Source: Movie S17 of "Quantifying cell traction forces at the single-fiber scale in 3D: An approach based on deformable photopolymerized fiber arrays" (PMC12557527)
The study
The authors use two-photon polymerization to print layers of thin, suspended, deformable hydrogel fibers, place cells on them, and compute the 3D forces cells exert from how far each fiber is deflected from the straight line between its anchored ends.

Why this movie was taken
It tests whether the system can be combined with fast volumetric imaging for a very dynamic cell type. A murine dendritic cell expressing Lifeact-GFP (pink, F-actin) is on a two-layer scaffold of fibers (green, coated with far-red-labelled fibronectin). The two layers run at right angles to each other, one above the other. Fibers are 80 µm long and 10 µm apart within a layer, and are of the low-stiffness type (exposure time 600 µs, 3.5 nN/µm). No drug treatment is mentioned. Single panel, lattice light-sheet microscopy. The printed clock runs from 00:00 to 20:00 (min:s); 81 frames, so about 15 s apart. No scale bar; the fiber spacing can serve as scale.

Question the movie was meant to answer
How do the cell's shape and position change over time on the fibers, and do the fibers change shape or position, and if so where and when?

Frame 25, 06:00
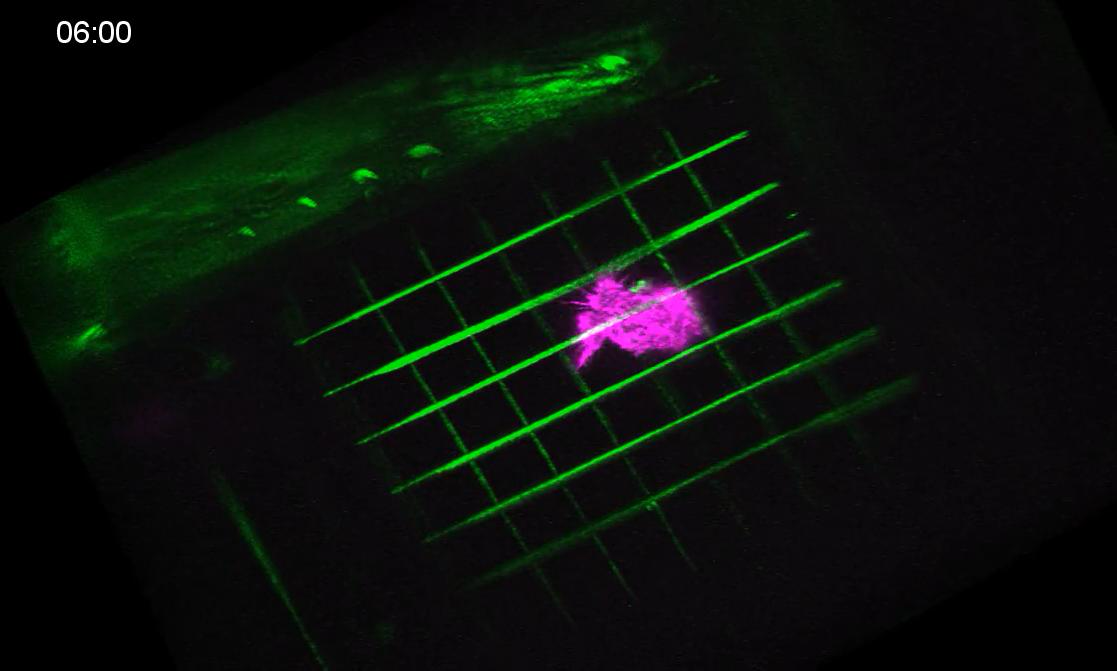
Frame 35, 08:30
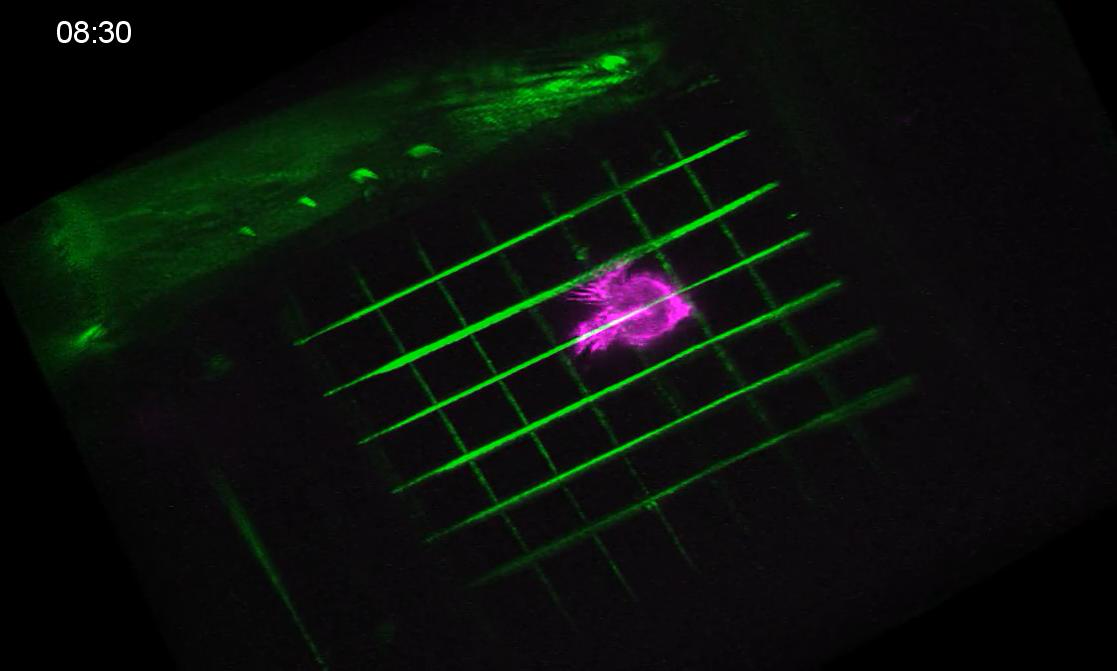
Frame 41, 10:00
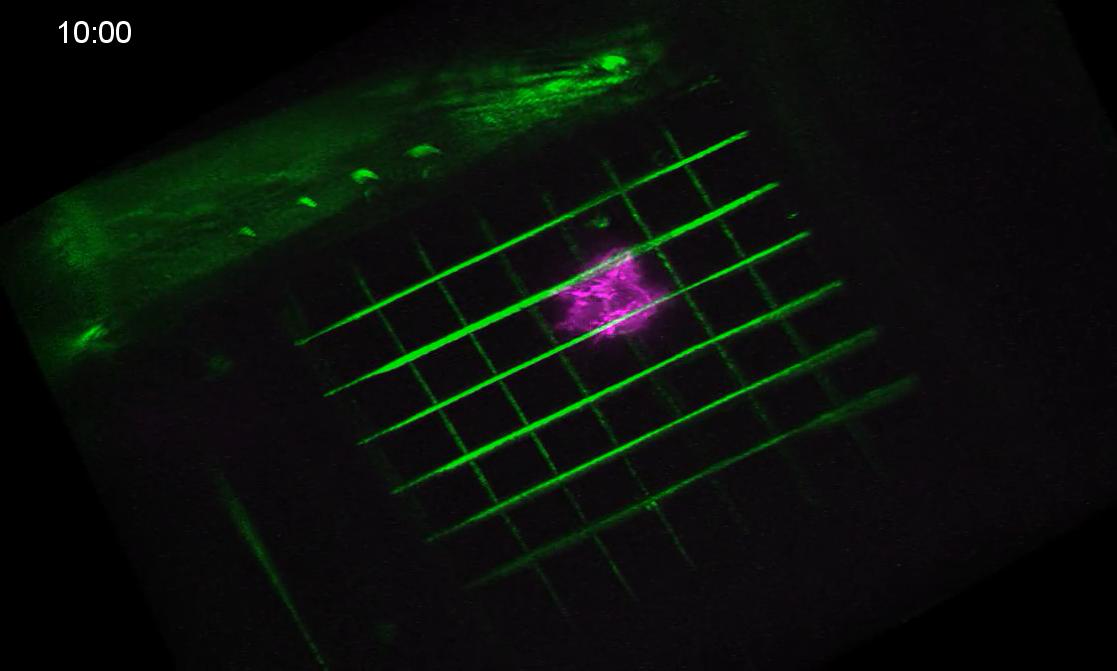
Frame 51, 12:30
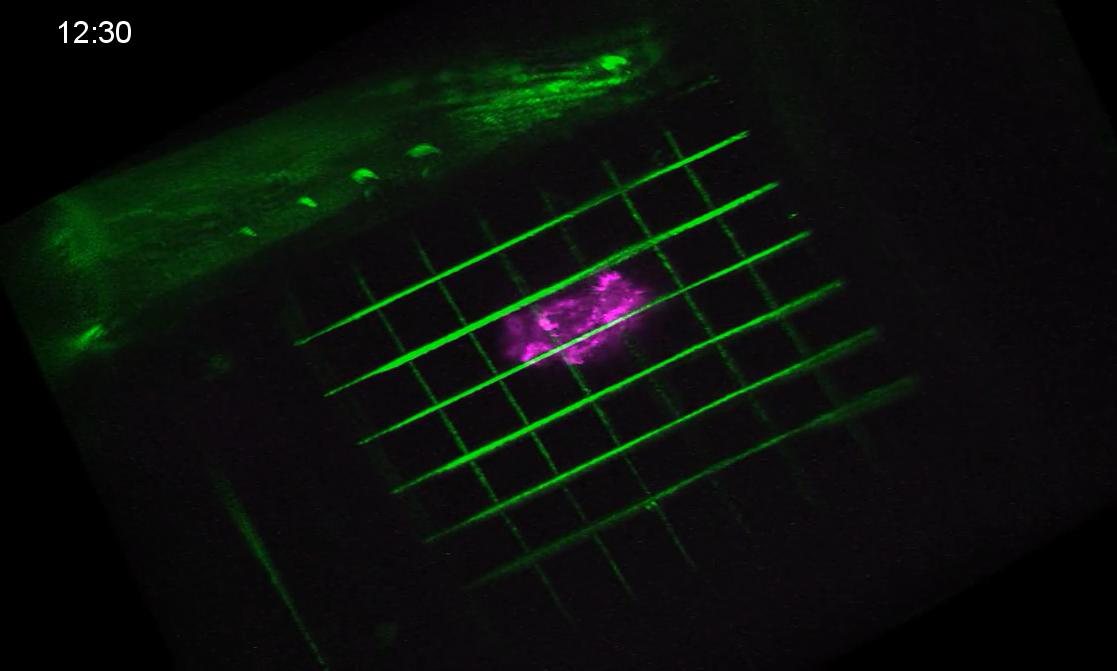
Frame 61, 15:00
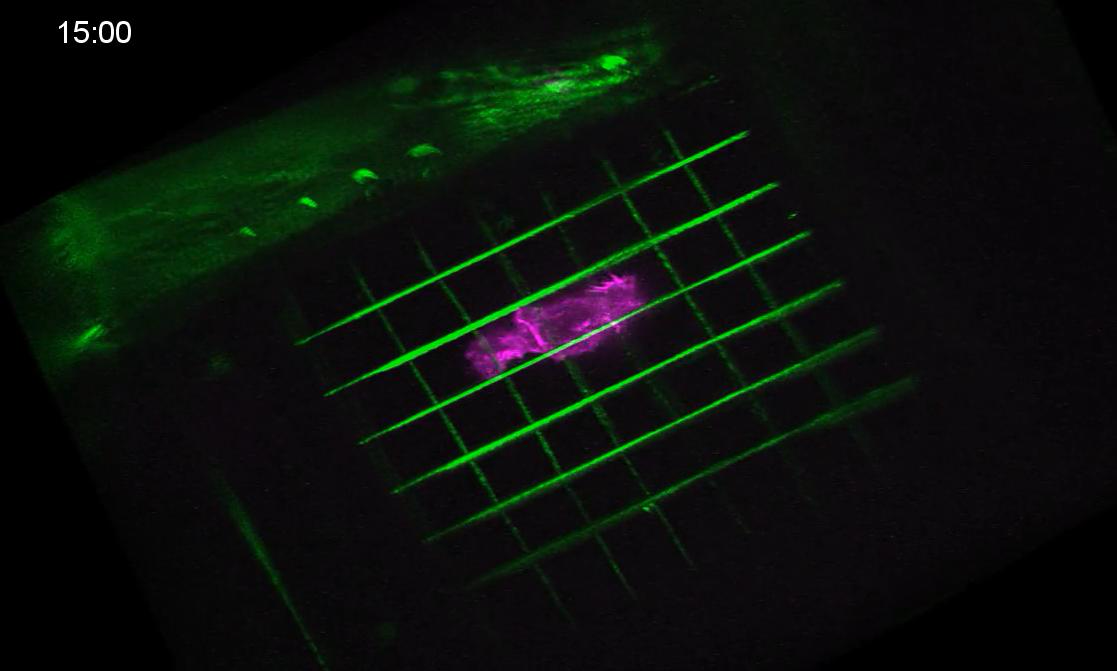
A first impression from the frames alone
Fronts run repeated grip, load and sudden-slip cycles, and slip coincides with loss of the front. Frames: one fiber is touched from about 05:15, drawn back up to about 0.9 µm by 07:45 and released by 08:45. A second is drawn about 0.9 µm at 14:15–15:00 and snaps back by 16:00, within one 15 s step. Each recoil accompanies collapse of that front, followed by a new direction. Established: clutch-like adhesions can fail under load. Inference: soft fibers may act as mechanical tests, with adhesion failure ending a front and freeing actin for a competitor. Alternatively, polarity switches first and the adhesion is then let go.

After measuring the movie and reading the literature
Dendritic cell withdraws before one fiber springs free
One dendritic cell grabs soft fibers, pulls them by up to about a micrometer and lets go; in 1 of the 2 described events its edge clearly began withdrawing 45-60 s before the fiber sprang back, while in the other the order cannot be told.

What cannot be tested comes first: this is one dendritic cell, imaged every 15 s, projected to two dimensions, with no marker of adhesion or myosin and no stiffness comparison. Cause is out of reach; order of events is partly within it.

The cell puts out one protrusion after another, and when one overlaps an orthogonal fiber it can hook and bend it. The first reader saw two pulls followed by recoil and proposed that adhesion failure under load ends a front and frees the cell to turn.

Both pulls are real (2 of 2). After drift correction F5 is drawn inward 0.7-0.8 µm and is free by 08:45; F2 is drawn 1.0 µm from about 14:30 and returns between 15:45 and 16:00. Both also bend outside the cell, beyond the noise of untouched fibers. "Repeated sudden slip" is too strong: F2 releases in one step, F5 in two, and F3, which the reader missed, relaxes from 0.95 µm over about two minutes.

For F2, the edge is furthest out at frames 60-61 at all five thresholds and withdraws until, at frame 64, almost nothing lies beyond the fiber's rest position; full recoil follows at frame 65. The replacing upper protrusion is clear one frame before the snap; its slight rise before that is no larger than an earlier fluctuation. Against this, F2 eased by about 40% just below the cell during the same withdrawal, so slow slip may have begun with retraction. For F5 the lobe shrinks while the pull on the cell side rises, recovers briefly, then leaves in the same frames as the recoil; the next front comes 2.5 minutes later. So 1 of 2 events shows retraction leading full recoil, and the other is undecided. The proposed "slip ends the front" is not supported, but it is not excluded.

The likeliest account is ordinary: a protrusion sticks, retracts for reasons inside the cell, and lets go as its edge reaches the fiber. Dendritic cells are known to retract competing protrusions through RhoA and actomyosin. The source paper already describes transient anchors and short-lived protrusions that deflect fibers, and shows the F2 window in Fig. 4F and S18. What is left as new is the timing in two events.

Two leftovers: F3 unloads as F2 loads and is pulled again as F2 snaps (one post hoc episode), and S18 shows F2 bent after 16:15 where S17 shows it straight in projection, possibly a tracking error.

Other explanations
1. Load-triggered adhesion failure ends the front (reader's main idea). For: F2 full recoil within one frame with a 22 px (3.3 µm) edge jump at threshold 60; partial unloading from frame 62; F5 front collapse continues after release. Against: F2's edge had already retreated behind the rest position before full recoil; F5 takes two frames and F3 about two minutes; 1 of 2 next fronts is 2.5 min late. About 0.25, as gradual slip starting with retraction is open.
2. An upstream polarity switch both retracts the front and releases adhesion (reader's alternative). For: upper protrusion clear one frame before the F2 snap. Against: no such order in F5. It overlaps the favored account and is not separable here.
3. Artefact (drift, bleed-through, segmentation). Against: drift-corrected motion outside the cell, larger than in untouched fibers. Below 0.03 for the deflections; the edge timing is more exposed because images are projections.
4. Tension passed between fibers (an added feature, not an exclusive rival). For: F3 unloads from 0.34 to about 0 µm as F2 loads (frames 57-61) and moves 0.22 µm as F2 snaps; step correlation -0.75, lowest of 19 shifts including zero. Against: post hoc, one episode; F3 also falls back at frames 66-68. About 0.3.

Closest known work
Nearest opened: PMC12557527 (source, passages, Fig. 4, S18): same cell; transient anchors and short-lived protrusions deflecting fibers. Left as new: only per-fiber release timing against the edge, in 2 events of 1 cell.
PMC7265309 (passages opened): dendritic cells extend several protrusions and retract all but one, through microtubule loss, Lfc/RhoA and actomyosin; without Lfc, retraction and adhesion resolution are defective. Same: internally commanded retraction. Differs: no single-fiber loads in passages read.
PMC8942371 (passages opened): high RhoA and falling traction precede edge retraction onset. Same: edge/traction timing. Differs: thousands of edge events, no fiber recoil. My F2 load peaks with the furthest edge and eases during retraction, so I claim no clear contrast.
Abstract openings only, not opened: PMC5614560 (HL-60 pseudopods by lattice light-sheet), PMC5458120 and PMC6345402 (motor-clutch), PMC6689027 (pulling sustains filopodia growth).

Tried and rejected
Bright fibers were not tracked, as the claim concerns orthogonal ones. F4 is blurred near the cell and its track was not relied on. The F5-side edge fails after about frame 40 because signal dims, and relative thresholds then jump to background; no edge claim is made there. The first S18 curve extraction clipped the plot and was redone. S14 could not test the timing. Total contractility was rejected as a proxy for a single release because it rises across the F2 snap. Dropped on rechecking: that F2's load was held throughout retraction, and that the upper protrusion was clear at frames 62-63.

